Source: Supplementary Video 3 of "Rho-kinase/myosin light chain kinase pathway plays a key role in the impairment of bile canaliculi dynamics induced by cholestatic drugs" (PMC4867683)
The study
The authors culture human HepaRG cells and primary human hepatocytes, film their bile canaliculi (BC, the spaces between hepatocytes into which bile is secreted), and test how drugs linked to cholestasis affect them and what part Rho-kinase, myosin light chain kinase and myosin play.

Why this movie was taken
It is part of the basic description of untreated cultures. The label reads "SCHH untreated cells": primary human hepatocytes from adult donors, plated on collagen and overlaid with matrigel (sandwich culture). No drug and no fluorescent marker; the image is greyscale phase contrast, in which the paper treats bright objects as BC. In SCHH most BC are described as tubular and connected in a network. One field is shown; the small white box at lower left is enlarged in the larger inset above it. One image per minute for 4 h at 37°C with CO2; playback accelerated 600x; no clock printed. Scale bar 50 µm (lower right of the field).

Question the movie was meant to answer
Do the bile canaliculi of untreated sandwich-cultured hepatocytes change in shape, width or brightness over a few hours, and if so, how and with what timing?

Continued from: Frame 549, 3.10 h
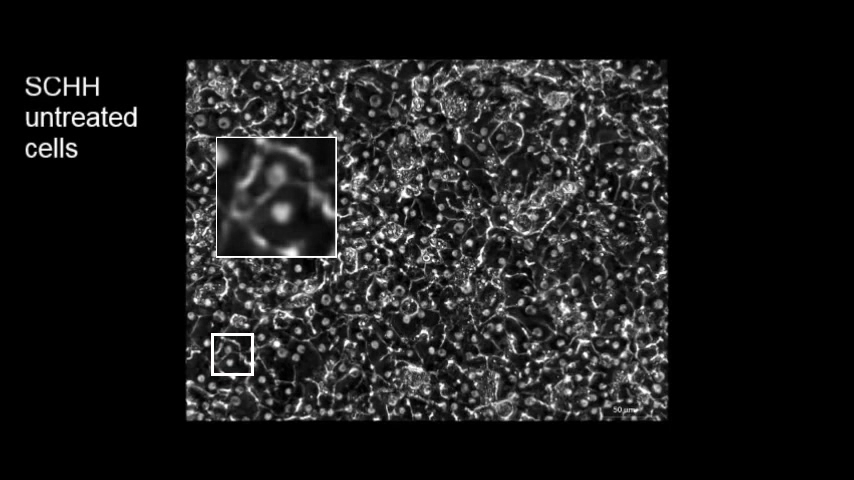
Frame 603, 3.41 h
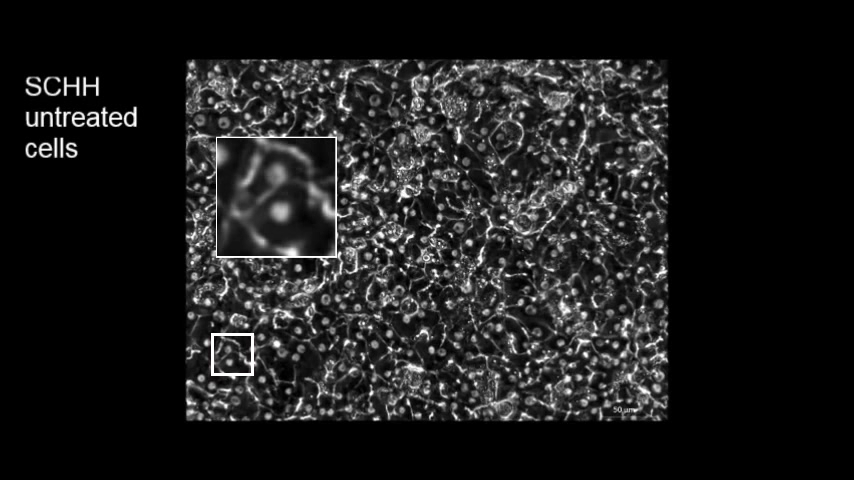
The canaliculus beside the arch continues to refill, now fastest in the stretch nearest the junction. Over these 18 minutes that stretch becomes about a third brighter above background, the middle about a seventh brighter, and the far end gains a little more. Secretion or inflow therefore still exceeds outflow and wall tension, and the lumen is re-expanding end to end. Uneven beads remain along it, which could reflect folds or constrictions in its walls. From other work, some canaliculi contain apical bulkheads, actomyosin-bearing membrane extensions across the lumen (PMC9930133), but phase contrast cannot show whether this tube has any.

The arch's descending limb looks thinner and fainter just above that junction, and its crest dims somewhat. Fluid could be shifting from the arch into the refilling tube, but a faint gap still separates them, and slight cell movement or focus change could contribute. The short tube across the upper nucleus and the segment beneath the lower nucleus hold nearly the same form, with no coordinated squeeze in the wider network.

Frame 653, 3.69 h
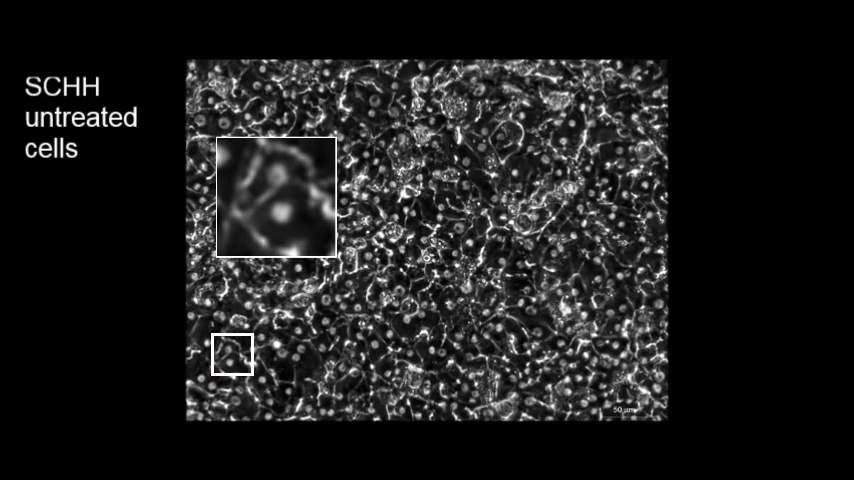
The canaliculus beside the arch is still filling over these 17 minutes, while the arch and the short tube across the upper nucleus lose some brightness. The near and middle stretches of the tube gain about a seventh above background, and its bright far end changes little. The arch's crest and the short tube each fall by about a sixth. The nuclei keep their sharpness, and opposite changes are hard to explain by focus, so some lumens are probably filling while others drain. Transfer between them is possible but not shown, because the gap at the arch's tip persists.

Elsewhere a short lumen beside a nucleus nearly disappears within about five minutes, near 3.55 h. It had faded once in the first hour and refilled by about 1.2 h, so this is its second narrowing. A local contraction or pressure release fits that speed, and the slow earlier recovery fits secretion. The wider network keeps its branches, with no coordinated squeeze.

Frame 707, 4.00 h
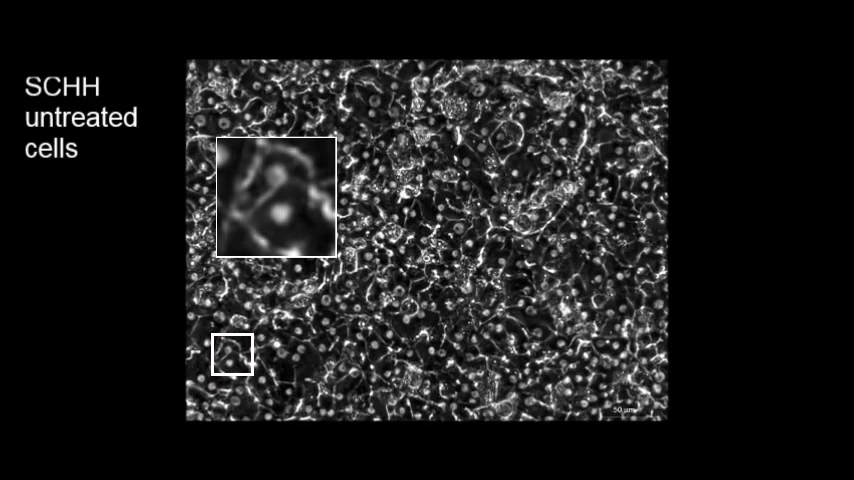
The canaliculus beside the arch ends the four hours almost fully refilled. Over these 18 minutes each stretch gains about another twentieth, and the tube is now at least as bright as in the first minutes. Near the junction it matches its fullest state at about 0.8 h; the middle falls slightly short and is more irregular. Secretion or inflow has probably restored the volume within altered walls. The arch's crest becomes smoother and recovers slightly and its descending limb looks a little more continuous, while the short tube across the upper nucleus stays dimmer.

Across the movie this lumen narrowed from about 0.95 h to 2.0 h and then took about two hours to refill, while the arch's limb faded in the first hour and never recovered. Canaliculi elsewhere emptied and refilled at other times, some within minutes. That fits locally set changes in actomyosin tension and fluid balance and not a network-wide squeeze. Without a marker or a drug, actomyosin remains an inference, and one cycle in this tube does not establish a regular rhythm.

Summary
Human hepatocytes in this sandwich culture share sealed canaliculi. From other work, transporters drive bile salts into these lumens, water follows by osmosis, and pericanalicular actomyosin can squeeze them; contraction and relaxation movements have been linked to bile flow and to Rho-kinase signalling (PMC5431934). The network stayed branched for 4 h, with steady average brightness and no synchronous squeeze, but single lumens changed strongly.

In the enlarged area, the thick canaliculus beside the arch filled slowly to about 0.8 h and narrowed from about 0.95 h, first at the junction and last at the far end. It was narrowest near 2.0 h and refilled steadily to 4.00 h, when it was at least as bright as at the start. The arch's limb faded by about 1.2 h and stayed faint.

Elsewhere, lumens filled over an hour or more, then emptied at different times, often within 5–15 minutes. A beaded canaliculus narrowed near 0.4 h, refilled, and narrowed again, less deeply, near 2.5 h. Slow filling by secretion and local contraction or release fit best, though none was measured.

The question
Largely answered. Untreated canaliculi do change width and brightness. The enlarged tube's narrowing took about an hour and its refilling about two. Other lumens narrowed within minutes and recovered over one to two hours. Timing differed between lumens, including neighbours, although small clusters sometimes fell together.

Two lumens narrowed twice, about two and three hours apart. Four hours is too short to establish a regular rhythm. Phase brightness mixes lumen depth with focus, and much of the enlarged tube's change is in brightness and less in measurable width. Nuclear sharpness stayed constant, so focus is not the main cause. Nothing here shows contraction directly. In the same study's HepaRG films, canaliculi swell under the Rho-kinase inhibitor fasudil, which supports a motor role in those cells but does not test it here.

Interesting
1. Filling is slow and emptying can be abrupt. Across the field, about three times as many sites lost at least 40% of their brightness within 20 minutes as gained that much. Secretion may load a lumen until contraction, a leak or an opened connection releases it; in other work, puncturing the apical membrane deflates a canaliculus (PMC9930133). Moderately sure of the asymmetry, because some sites reflect movement. Test: film a myosin reporter and a fluorescent bile acid together, with and without fasudil.

2. The thick tube narrows from the junction outward over about half an hour while the neighbouring arch does not swell. A persistent faint gap separates them, so they may be isolated lumens. In living mouse liver, small molecules spread along canaliculi mainly by diffusion without measurable directed flow (PMC7527507). Sure of the order, unsure of the cause. Test: photobleach a fluorescent bile acid on one side of the gap.

3. The segment beneath the lower nucleus gradually extends a faint link to the opposite junction after about 2 h, while one arm of the curved border there fades. Hepatocytes may be remodelling lumen connections. Moderately sure of the shape change, unsure of new continuity. Test: label ZO-1 and an apical membrane marker live.

